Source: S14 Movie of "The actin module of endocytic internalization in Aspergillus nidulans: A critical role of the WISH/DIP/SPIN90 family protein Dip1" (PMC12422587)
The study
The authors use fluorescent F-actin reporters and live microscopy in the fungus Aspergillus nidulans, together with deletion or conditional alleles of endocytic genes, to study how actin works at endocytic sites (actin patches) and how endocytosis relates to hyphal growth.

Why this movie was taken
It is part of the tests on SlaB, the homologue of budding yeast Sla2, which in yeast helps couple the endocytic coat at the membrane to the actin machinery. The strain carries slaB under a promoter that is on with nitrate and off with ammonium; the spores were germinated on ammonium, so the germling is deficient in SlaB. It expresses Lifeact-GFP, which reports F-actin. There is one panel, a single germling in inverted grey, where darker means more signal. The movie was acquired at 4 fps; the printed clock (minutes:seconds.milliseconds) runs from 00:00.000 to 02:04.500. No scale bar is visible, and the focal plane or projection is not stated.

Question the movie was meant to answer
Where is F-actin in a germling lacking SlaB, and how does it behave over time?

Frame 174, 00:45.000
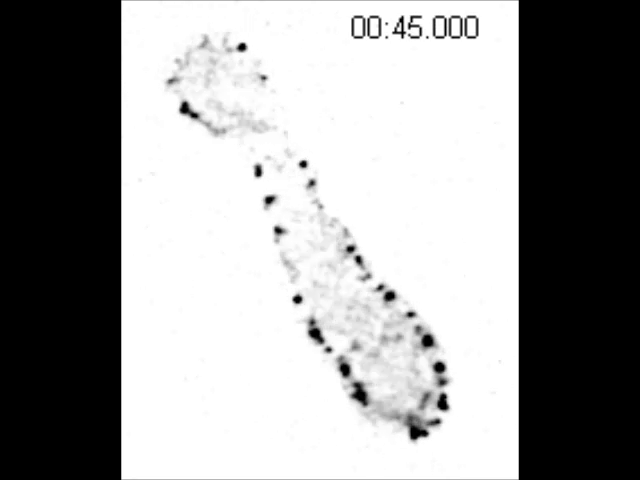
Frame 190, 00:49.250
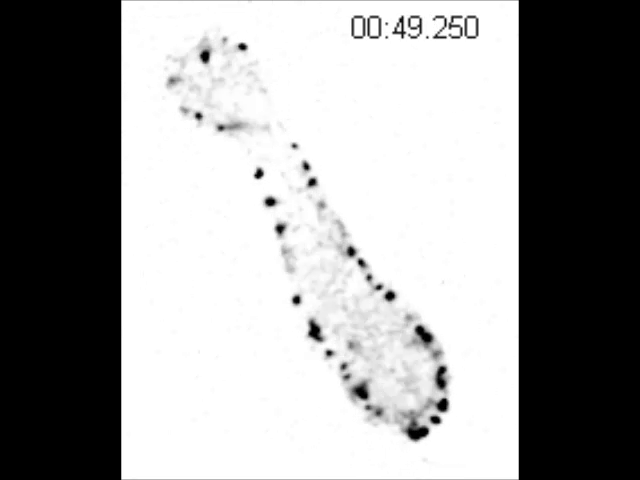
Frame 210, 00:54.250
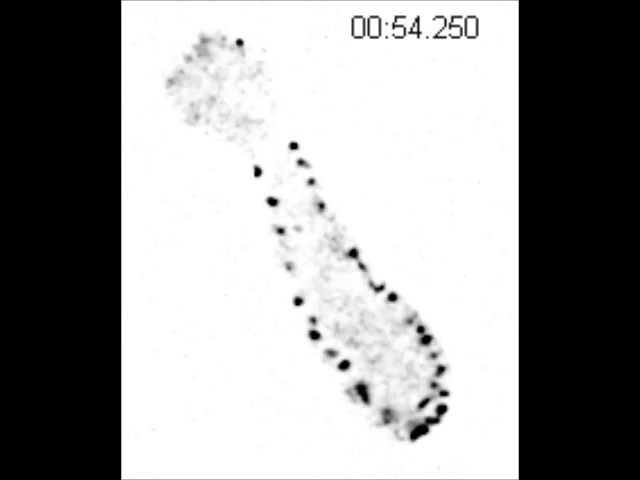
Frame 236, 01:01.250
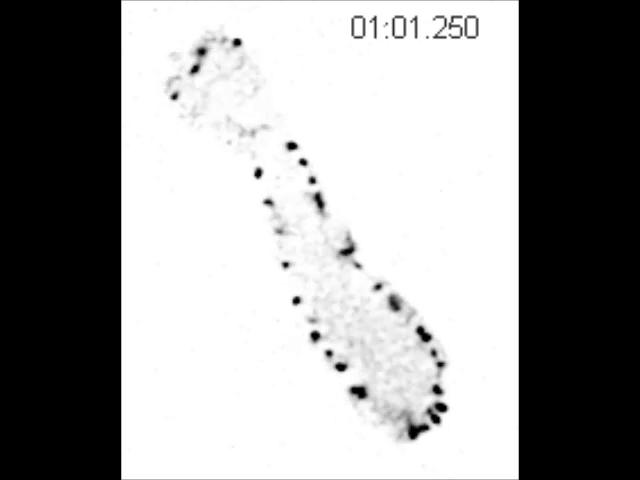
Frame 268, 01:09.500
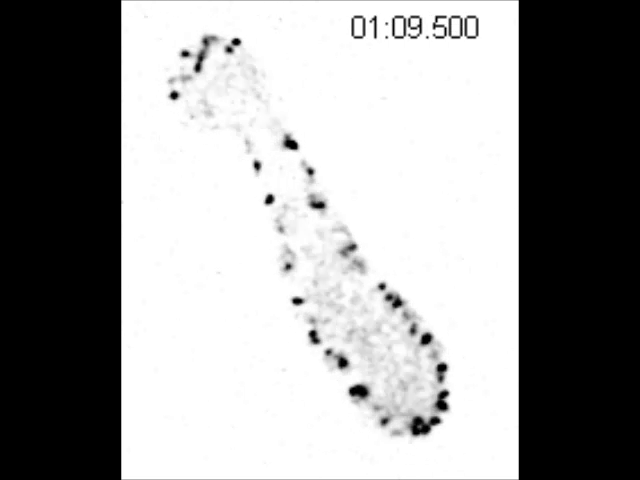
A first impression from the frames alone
Rare inward actin departures recur at one cortical spot. Frames: at about 00:42 a focus lies free inside the cortical row, at about 00:52-00:57 a rod stands off the row, and at 02:02-02:04.5 a weak detached spot appears. On the contact sheets all three lie at nearly the same place, within about one focus width, although crowded foci line much of the broad end. Inference: this sector may be a hotspot where actin repeatedly detaches, or where a few sites still internalise because of residual SlaB or a SlaB-independent route. It may instead be a place where the membrane curves under the focal plane. The notes treated the events separately.

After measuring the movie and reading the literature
Detached actin at one spot: no hotspot
In one fungal germling lacking SlaB, actin stands off the membrane at the noted place, but the first two of three sightings are one roughly 20-second episode, the third never clearly separates, and inward shifts also occur elsewhere in the same cell.

What cannot be tested comes first: there is no depth information, no coat, cargo or cable marker, and no second fast movie of a SlaB-deficient germling. What follows describes one cell.

Without SlaB, actin should stay on the cortex because its force no longer reaches the membrane. The question was whether one place near the swollen pole repeatedly lets actin go.

The three sightings are real, but they are not three events. At about 00:39-00:42 a bright focus leaves the row and ends about 0.45 um deeper, then dims. Signal then remains on the same line until the rod of 00:50-00:58: all 29 of 29 intervening frames exceed the 95th percentile of baseline frames. So the first two sightings are one episode of about 20 s. The rod, up to about 1 um long, then moves back out to the row, unlike an internalised patch. The last sighting is a weak spot beside a cortical focus, with no net travel and no contrast above baseline on that line.

The site is not unique. Of seven tracked inward shifts outside the spore, one is at the target, four at the pole and two on the left flank. I checked two by eye; the other five are weaker, and pole counts are inflated by haze. Equally, the shifts are not uniform: 23 of 29 sampled positions are nearly silent. The fair statement is a loose bias toward the broad pole in one cell, not a hotspot.

The best reading is a short cable or worm-like fragment joined to crowded patches. The paper shows such a cable growing from a patch in Fig 4D and worms in Fig 5. Against it, wild-type cables usually travel far, whereas this rod stayed put. Curved membrane is a serious rival, since inner foci persist for long periods in the spore. Leaky internalisation is possible for two events, because wild-type patches move inward just before vanishing.

The paper says the clumps do not progress and shows the left flank. It does not mention inner rods. Many foci do persist, with 23% of tracks over 20 s against 0 of 115 in a wild-type panel, although medians are similar and the comparison is unmatched. The finding is a minor caveat to "do not progress": a new setting for a structure already described in this fungus.

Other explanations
1. Tilted or curved membrane bringing out-of-plane foci inside the outline: about 0.25. Test needed (z-stack) cannot be run. For: long-lived inner foci in the spore (arc 570, frames 303-454) and haze at the pole. Against: A moves about 10 px in a few seconds, B is a moving rod; gliding over a dome is not excluded.

2. Occasional internalisation through residual SlaB or another route: about 0.12. Test needed (coat or cargo marker) cannot be run. For: A and the pole event at frames 266-276 (2 events) move in 10-11 px over 2-3 s and dim, as wild-type patches do at end of life. Against: A continues into a rod that returns outward.

3. Fixed cortical hotspot: about 0.03. Against: two independent sightings at most, one of them weak; more inner signal at the pole. For: 3 of 3 sightings do lie close together, and most flank arcs are silent.

4. Noise, splice, drift or display artefact for A and B: under 0.03. C cannot be separated from blur.

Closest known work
Nearest: PMC12422587 (source; passages and figures opened). Same: in wild type, cables nucleated from patches (Fig 4D), worms (Fig 5), and patches moving inward before vanishing (Fig 3C, S3B). Differs: not described for slaB-deficient cells. Left as new: only that one such germling also shows a short detached rod.

PMC4114835 (passages opened): argues for an Abp1-dependent uptake route in budding yeast under low latrunculin A; no departures from a site in a SlaB-deficient cell in the passages read.

PMC8738963 (passages opened): End4/Sla2 as membrane-actin link in fission yeast; departures not described in passages read.

PMC8129110 (one passage opened): Sla2-Ent1 anchor structure; nothing relevant found.

PMC5338921, PMC4860496 (openings only): A. nidulans endocytosis and actin cables. 

Budding yeast sla2-null actin-tail papers are a lead from memory; searches did not return them.

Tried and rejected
Outline failed twice and was rebuilt. The 5-px linker missed visible event A, so its null there is unused; the 8-px linker finds it. The a check component A-B merged pole haze and was replaced by the chord test. C as an independent departure: rejected. 

Comparison with S17 is unmatched in scale and threshold: median lifetime is similar (wild type 8.4 s, S14 9.1 s), which goes against simple persistence; 0 of 115 wild-type tracks but 23% of 266 S14 tracks exceed 20 s; 17% of S14 tracks still have net displacement over 7 px (38% wild type).

